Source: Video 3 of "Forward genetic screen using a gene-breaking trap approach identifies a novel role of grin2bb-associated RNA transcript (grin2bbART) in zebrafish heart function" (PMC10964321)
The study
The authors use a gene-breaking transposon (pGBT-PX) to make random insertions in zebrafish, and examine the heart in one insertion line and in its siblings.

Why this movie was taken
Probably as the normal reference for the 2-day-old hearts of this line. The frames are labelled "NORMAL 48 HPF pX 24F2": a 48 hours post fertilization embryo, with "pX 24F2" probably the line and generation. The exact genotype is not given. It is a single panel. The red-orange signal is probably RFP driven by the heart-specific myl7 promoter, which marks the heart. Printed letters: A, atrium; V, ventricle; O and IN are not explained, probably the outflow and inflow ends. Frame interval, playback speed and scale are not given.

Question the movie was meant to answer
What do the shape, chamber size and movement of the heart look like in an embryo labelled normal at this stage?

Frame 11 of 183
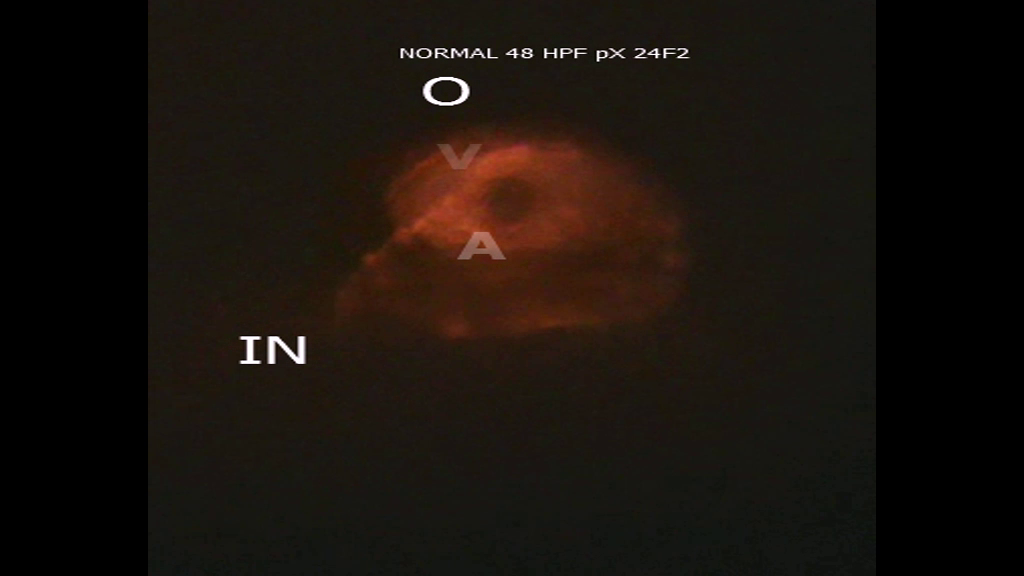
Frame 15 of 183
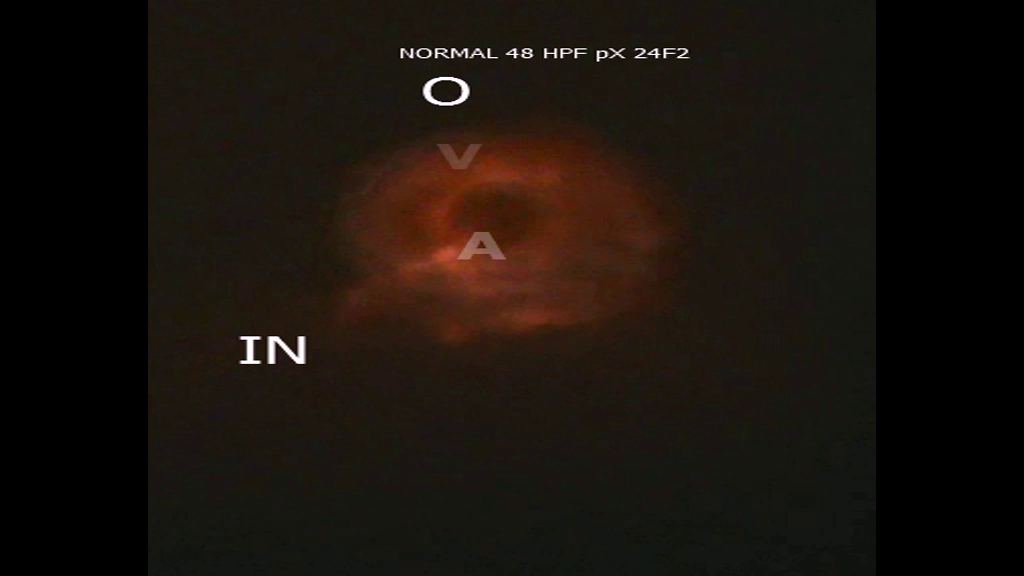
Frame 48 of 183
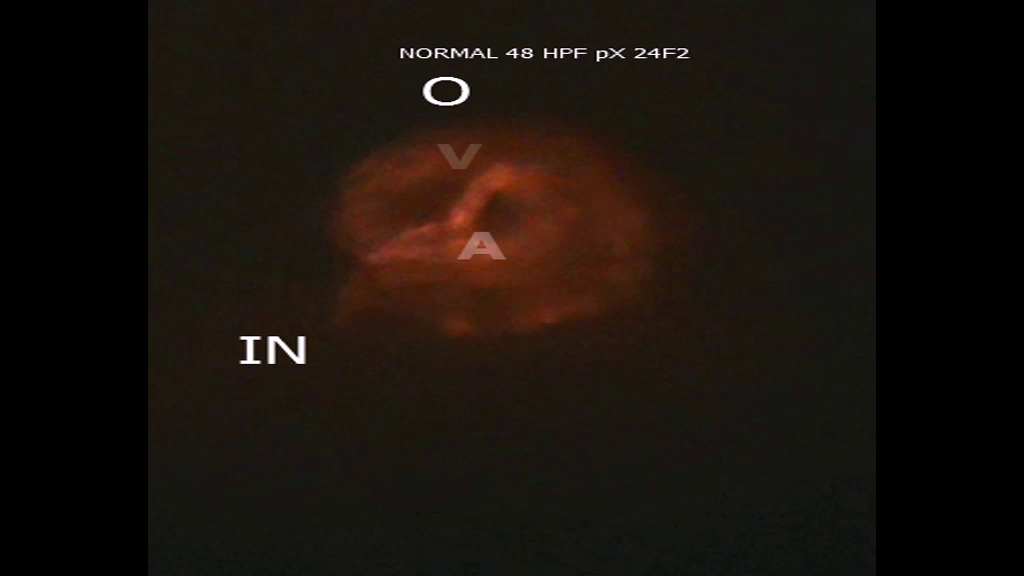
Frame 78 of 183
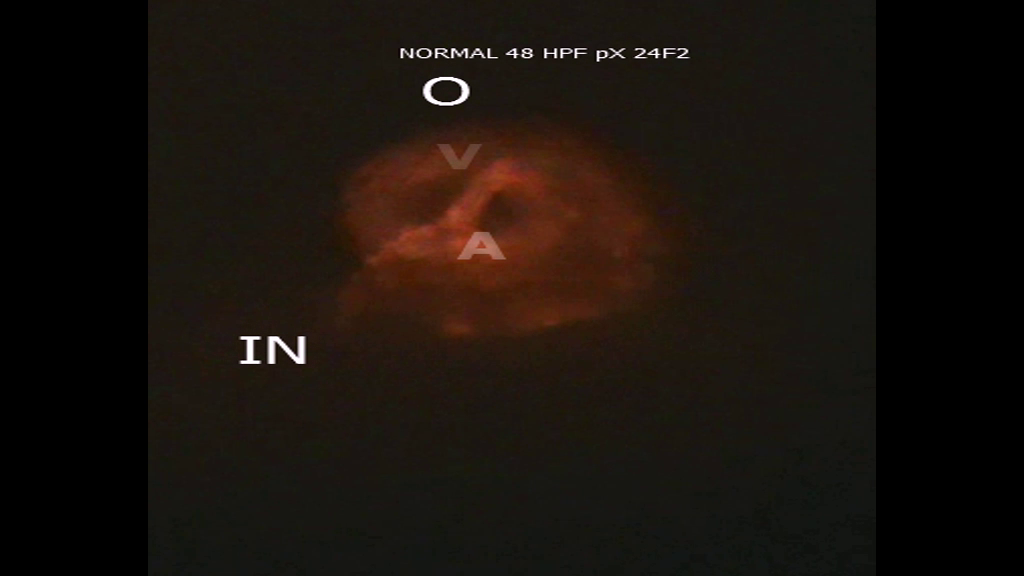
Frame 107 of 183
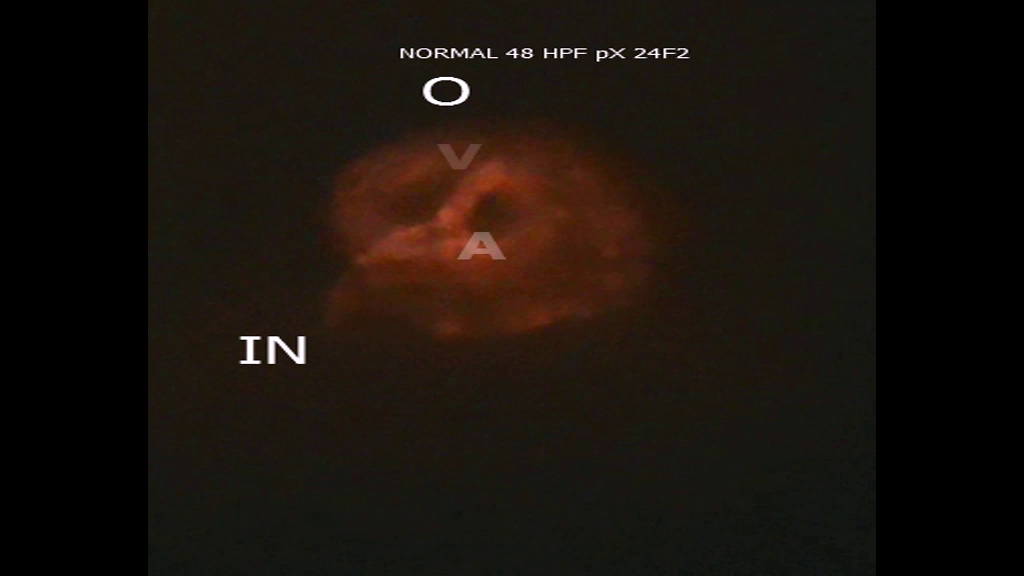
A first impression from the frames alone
The central hollow fades as the atrium starts to contract, then suddenly widens. Seen: late in the compact ventricular phase the hollow becomes shallow and low in contrast (27, 42, 115) as the wall near IN draws in. It then appears large and round as the ventricle reopens (15, 73, 131, 146, 175), and is a narrow slit by full filling (47, 105, 120). This fade, widening and narrowing recurs in beat after beat. Inference: atrial onset may first move or squeeze the canal mouth, before blood pressure or ventricular relaxation opens it. A space belonging only to the atrium or only to the ventricle does not easily fit all three phases. The widest state coincides with the fastest motion and softened edges, so the true increase in area is uncertain.

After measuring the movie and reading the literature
Dark hole in beating heart fades, then opens
In one two-day-old zebrafish heart, a dark hole in the glowing muscle lost contrast and then widened on 12 of 12 beats; the widening and collapse also occur in two other hearts and look like the ordinary opening and closing of the passage between the chambers, while the strong fade was seen only in this heart and its cause is untested.

What could not be tested comes first: only heart muscle is labelled, without optical sections, so neither the identity of the hollow nor the cause of its fading can be decided from these movies.

The observation itself is real. I segmented the hollow in all 183 frames and compared it beat by beat. In 12 of 12 beats it loses contrast (to 0.59-0.87 of its plateau), then widens 1.25-2.48-fold, then falls to about half its peak within four frames. The narrowing is less exact than described: the smallest area comes in early to mid ventricular contraction, not at full filling. The fade starts together with the inward movement of the wall near IN (difference +0.25 frame, interval including zero) and about three-quarters of a frame before the ventricular edge re-expands.

The first reader feared that motion blur inflates the wide state. It does not. Blurring other phases or mixing neighbouring frames gave at most 963 pixels and a brighter floor, against 1,558 pixels and the darkest floor in reality.

Two other hearts are comparable. In Video2, labelled normal, the hole widens and then collapses in 8 of 8 beats; in Video4, labelled mutant, in 7 of 7. Edges are sharp, although part of the widening there is gradual, during ventricular contraction. The strong fade does not repeat: contrast before opening is 0.84-1.11 in Video2 and 0.87-1.11 in Video4, and the floor usually darkens (7/8, 6/7) rather than brightens as in the main movie (11/12). The small area dip before opening, 12/12 here, is also not convincingly present there.

For the widening and collapse I favour the atrioventricular canal, or its muscular ring, seen end-on. Against this, the hole remains open during ventricular contraction in all three hearts, so a loop gap or ventricular lumen remains possible. For the fade, I lean weakly toward walls moving across or tilting over the hole. A simple overlay by the brightening atrium is not supported, since most atrial brightening follows fade onset and the rim dims. A brief squeeze is not excluded.

The source paper uses these movies for heart enlargement; its text passages, Figures 1 and 3 and Figure S2 do not show the hollow's cycle. Canal closing by muscle contraction and reopening on relaxation is already described (PMC6463132), as is filling by suction then atrial contraction at 48 hpf (PMC2773122). What is left is a fade in one heart, in one view. Low interest.

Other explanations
1. Brief squeeze or displacement of the canal mouth at atrial onset (first reader): about 25%. For: area dips in 12/12 beats and the fade starts with the IN wall. Against: dip in Video2 only 0.90-1.21 (4/8 beats at or below 1.00) and in Video4 0/7 (1.21-2.02); contrast ratio there 0.84-1.11 and 0.87-1.11. A weak contrast loss does occur in 7/8 Video2 beats, which keeps this open.
2. Motion blur: rejected for the widening. For the fade, possible in part: 16-24 px blur lowers compact contrast only from 27.2 to 24-25, less than the fall seen to 21.9.
3. Hole is ventricular lumen or a gap within the heart loop, not the canal: about 30%. For: open through ventricular contraction in all three hearts; muscle label only. Against a simple lumen: it shrinks near ventricular filling.
4. Letter A interfering: overlap 0-3 px in fade and wide frames of the main movie. It was not removed in Video4, so areas there are less exact.
5. Pressure- versus relaxation-driven opening: not separable.

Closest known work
Nearest: PMC6463132 (passages opened), review of cardiac jelly: canal closure is active, driven by contraction of the surrounding myocardium, and reopening depends on its relaxation. Same: cyclic closing and reopening. Differs: general, largely chick; the passages read do not describe a pre-opening fade.
PMC2773122 (passages opened): zebrafish 48 hpf canal flow, early filling by ventricular suction then filling by atrial contraction; canal diameter measured every ten frames. Differs: flow, no hollow area by phase in what I read.
PMC3751826 (passages opened): canal oscillates with atrial and ventricular diastole; endocardial label, moving-wall simulation.
PMC406391 (passages opened): endocardial ring at the boundary at 48 hpf; anatomy only.
PMC8284633 (abstract only): volumetric fast imaging that could settle it.
Left as new: only the fade and small area dip, in one heart.

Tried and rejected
Local-minimum tracking jumped outside the hollow. First segmentation window cut off its top and lost it in half the beat; enlarged. Blur and frame mixing failed to create the widening. Whole-image period fits for Video5/6 weak; phase pooling of Video5 scattered from segmentation switching and drift, not counted. Phase pooling of Video4 smeared by irregular beats (35), replaced by beat-by-beat measures (40). My earlier explanation of the fade by atrial brightening was tested and weakened: most atrial brightening comes later.

